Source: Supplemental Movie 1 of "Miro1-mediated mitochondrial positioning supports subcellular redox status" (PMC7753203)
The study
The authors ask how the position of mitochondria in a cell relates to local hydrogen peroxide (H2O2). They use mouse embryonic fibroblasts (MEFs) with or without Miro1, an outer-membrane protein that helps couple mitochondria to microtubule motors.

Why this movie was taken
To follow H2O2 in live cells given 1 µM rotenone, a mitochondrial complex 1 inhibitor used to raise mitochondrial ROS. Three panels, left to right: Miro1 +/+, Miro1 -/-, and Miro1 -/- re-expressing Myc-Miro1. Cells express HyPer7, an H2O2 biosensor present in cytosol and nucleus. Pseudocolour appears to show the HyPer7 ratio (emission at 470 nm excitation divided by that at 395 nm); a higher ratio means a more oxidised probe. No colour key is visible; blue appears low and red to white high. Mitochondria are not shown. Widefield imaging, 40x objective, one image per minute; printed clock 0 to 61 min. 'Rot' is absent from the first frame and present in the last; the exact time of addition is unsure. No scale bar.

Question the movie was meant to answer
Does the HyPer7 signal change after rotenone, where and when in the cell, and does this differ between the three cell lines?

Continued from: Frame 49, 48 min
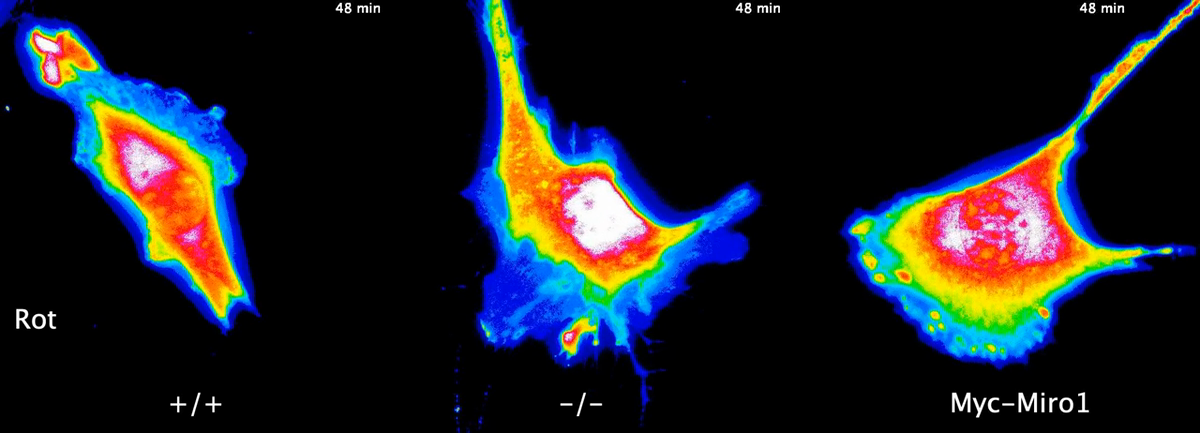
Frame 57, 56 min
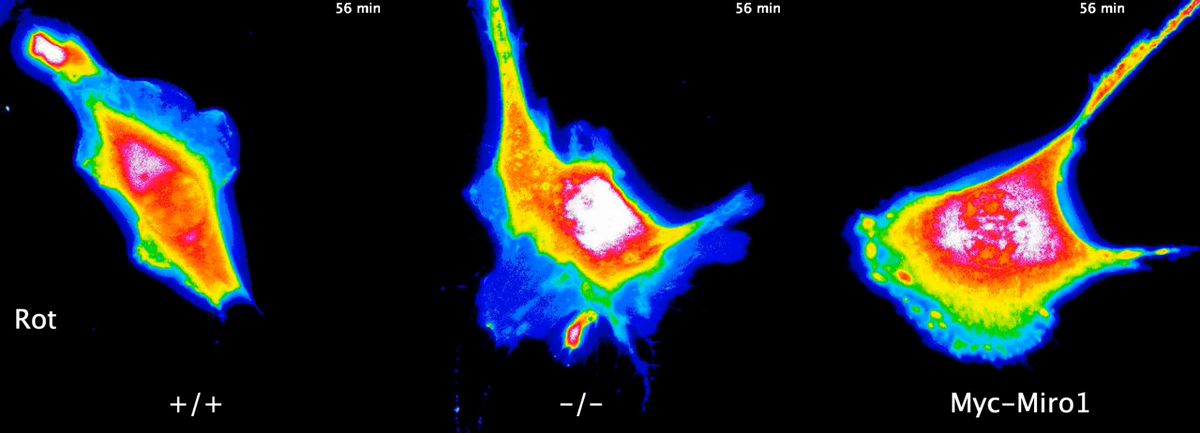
The +/+ cell's response is reversing: its high central patch fades clearly and its rear patch shrinks to a small remnant by 56 min. Probe reduction may be outpacing any rotenone-driven H2O2, although the cell is also changing shape, with its tail drawing in while one side spreads, so thinning or photobleaching could contribute. A rounded, lower-signal region with small spots lies between these patches and is probably the nucleus, which places the central patch in perinuclear cytoplasm.

In the front lobe, the inner patch fades by about 52 min while the tip patch persists, again favouring moving folds or cytoplasm over diffusing H2O2. One flank unfolds a thin, rounded, low-signal sheet, and the other develops an uneven bulge, so actin remodelling probably continues.

The Miro1 -/- nuclear region stays at the display ceiling, and its compact edge spot persists. The Myc-Miro1 perinuclear signal changes little, but its lower margin draws in and loses spots as moderate signal moves nearer the edge, and its long process strengthens; retraction and thickening explain the margin change more simply than oxidation spreading outward.

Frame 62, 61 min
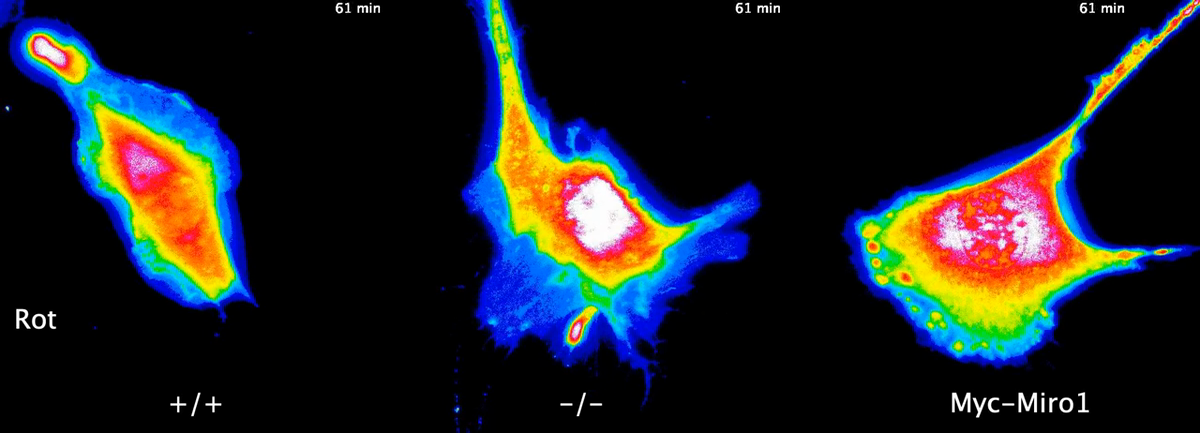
About 57 minutes after the rotenone label appeared, the +/+ cell has given back its gain: perinuclear HyPer7 signal keeps falling and, with the rear remnant nearly gone, both are close to their 0 min levels. Probe reduction exceeding oxidation would do this, though thinning or bleaching would look similar. The Miro1 -/- nuclear zone stays at the display ceiling and is at most slightly smaller, while the Myc-Miro1 perinuclear signal holds above its starting level.

The +/+ edge keeps folding. One flank raises a patchy rim by 58 min that mostly subsides within a minute; the other flattens its bulge while a thin, low-signal sheet spreads nearby, probably by actin assembly. Such rapid local reversals again favour thickness over lasting oxidation.

Overall, any response was slow and differed in form: transient in the +/+ cell body, confined to the nucleus in the Miro1 -/- cell while its cytoplasm weakened, and sustained in the Myc-Miro1 cell, where the cytoplasm toward the lower margin and both processes also ended higher. Defocus clouds the rescued cell's timing, and shape changes accompany every gain, so these single cells do not isolate a Miro1 effect.

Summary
Mitochondria release superoxide that becomes H2O2. Peroxiredoxins restrain its spread, while thioredoxin-driven reduction opposes HyPer7 oxidation (in yeast, PMC8148214). Miro1 helps set where mitochondria, and so the H2O2 source, sit; Miro1-knockout fibroblasts hold them nearer the nucleus (PMC5793800).

From 0 to 3 min, before the rotenone label, HyPer7 signal was already highest in all three cell bodies, and the +/+ centre had begun to drift up. No burst followed the label at 4 min. The +/+ perinuclear cytoplasm rose from about 8 to 12 min, dipped, held high until the mid-40s and was back near its starting level by 61 min. The Miro1 -/- nucleus rose briefly to 14 min, then more from about 28 to 44 min, while cytoplasm at the base of its long process fell steadily.

The Myc-Miro1 cell lost signal through defocus from about 1 to 6 min. It regained its starting pattern by about 17 min, then rose above it in nucleus, perinuclear cytoplasm and both processes.

All three cells remodelled their edges, most vigorously the +/+ front lobe, and the +/+ tail drew in.

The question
The movie answers this only partly. Signal changes after rotenone are slow and local, with no cell-wide burst. The +/+ cell gains signal in front and rear perinuclear cytoplasm, then loses it; its lobe gains intense patches, but these move like folds. The Miro1 -/- cell gains signal over its nucleus, not its broad periphery. The Myc-Miro1 cell ends above its starting level at its centre, in the cytoplasm toward its lower margin and along its processes (0, 32 and 61 min).

This pattern fits Miro1 widening H2O2 distribution, but doesn't establish it: one cell per line, no vehicle control, a saturated display, baseline drift, defocus (1-6 min) and thickness-like gradients all limit it. In the paper's second movie, which shows no rotenone label, a +/+ nucleus also slips and a -/- nucleus also rises over 19 min, so such drifts may not need the drug, though that movie's treatment isn't stated in the frames.

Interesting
1. The Miro1 -/- nucleus strengthens while nearby cytoplasm weakens (10 versus 61 min). Nuclear oxidation could be outpacing reduction, or the nucleus could be thickening as the cytoplasm thins. The contrast is fairly certain, its cause uncertain. Test with nucleus- and cytosol-targeted HyPer7, an H2O2-insensitive control probe and confocal volume measurement.

2. The +/+ lobe repeatedly concentrates signal into moving patches (notes from 17 min), and a Miro1 -/- edge spot intensifies as it condenses (44 to 52 min). These are probably folds or ruffles, with moderate confidence; local NADPH oxidase activity is possible. Test with actin and membrane markers, the control probe and NADPH oxidase inhibition.

3. The Myc-Miro1 processes gain signal steadily: the long one strengthens along much of its length, and the side one as its outer part thins and retracts (17 versus 61 min). Transported mitochondria could supply H2O2 there, or cytoplasm may have moved in. The gain is clear, its cause is not. Test by imaging mitochondria with HyPer7 and using transport-deficient Miro1.

